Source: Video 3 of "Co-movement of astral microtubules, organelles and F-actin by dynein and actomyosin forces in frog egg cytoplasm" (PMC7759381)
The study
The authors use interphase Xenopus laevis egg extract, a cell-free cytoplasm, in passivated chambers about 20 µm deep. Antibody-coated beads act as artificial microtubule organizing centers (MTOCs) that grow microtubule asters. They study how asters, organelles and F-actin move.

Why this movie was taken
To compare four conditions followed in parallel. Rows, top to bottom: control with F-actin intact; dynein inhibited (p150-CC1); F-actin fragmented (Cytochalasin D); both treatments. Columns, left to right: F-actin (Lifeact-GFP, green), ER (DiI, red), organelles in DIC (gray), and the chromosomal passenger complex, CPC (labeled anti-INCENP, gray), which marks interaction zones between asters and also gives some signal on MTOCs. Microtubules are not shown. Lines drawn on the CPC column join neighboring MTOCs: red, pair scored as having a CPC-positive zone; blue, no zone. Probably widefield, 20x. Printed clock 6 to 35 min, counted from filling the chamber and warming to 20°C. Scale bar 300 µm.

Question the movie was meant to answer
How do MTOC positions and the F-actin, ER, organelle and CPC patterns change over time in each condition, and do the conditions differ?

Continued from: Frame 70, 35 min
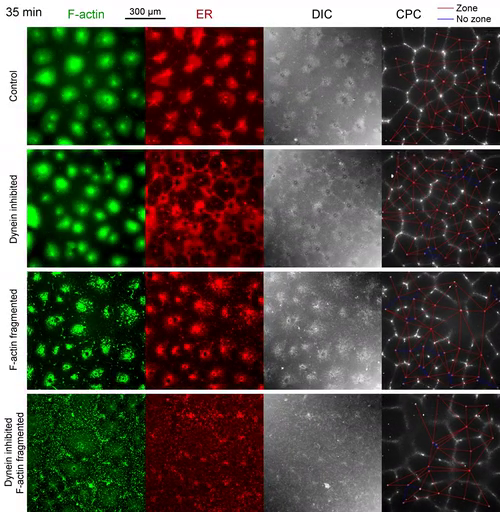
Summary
Bead MTOCs grow asters, CPC assembles where they meet, and motors and contractile actin rearrange the cytoplasm around them. At 6 min few zones exist. By 12 min CPC lines form near-closed polygons with intact F-actin and shorter segments without it. Intact F-actin splits along these zones into aster-centered islands by 22 min, with or without dynein, suggesting local disassembly plus gel contraction, probably by myosin.

Membrane position depends on both dynein and F-actin. Control ER thins along zones from 12 min and gathers at MTOCs, with DIC-visible organelles following from about 19 min. With F-actin fragmented, dynein gathers ER and actin puncta together faster and more tightly, clearly by 9 min. With dynein inhibited, ER-poor holes at MTOCs deepen until 12 min, but from 15–19 min ER leaves the boundaries and condenses in rings around those holes and in strands joining MTOCs, following the actin islands. Only in the doubly treated extract do ER and puncta collect at the boundaries, plainly by 15 min. Change is slow by 35 min.

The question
Largely yes. The patterns differ: compare 6, 12, 22 and 35 min. Boundary clearing of ER needs either dynein or intact F-actin; packing ER at the MTOC needs dynein; CPC zones form in every condition.

MTOC positions differ too. Neighbors starting 60–130 µm apart spread from about 100 to 158 µm in the control, mostly by 19 min. They gain about 25 µm with dynein inhibited, and 30 µm in each extract with fragmented F-actin, where movement is slower and longer. Zone-positive close pairs gain most in the control, and pairs without a zone gain little in the inhibited extracts. Much of the remaining control and doubly treated movement is shared drift, about 70–80 µm. This fits dynein and actomyosin both supporting separation, but each condition is one field with few close pairs and unequal spacing. In a related cycling extract, myosin-II inhibition slowed centrosome separation about threefold [PMC13640693].

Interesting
1. Without dynein, intact F-actin reverses ER sorting: boundaries are ER-poor with the gel and ER-rich without it. The contracting gel probably carries membrane inward against a weaker outward bias from kinesin or microtubule exclusion. The pattern is fairly sure, the cause uncertain. Test: inhibit myosin-II or kinesin-1 with dynein already inhibited.

2. CPC lines are fairly continuous at 12 min in the intact-actin extracts but become beaded, often brightest at vertices, by 28–35 min. CPC may concentrate onto fewer, tighter microtubule bundles, though bleaching could exaggerate the gaps. Moderately sure. Test: image tubulin with CPC at higher resolution and measure CPC turnover by FRAP.

3. At 6 min, actin-poor discs in the intact-actin extracts surround or overlap clumps of ER and organelles; in the control, ER-poor patches occupy similar places at 12 min. Early local contraction might collect membrane there, or loading might leave clumps. Low confidence. Test: film from filling onward, with and without myosin inhibition and beads.

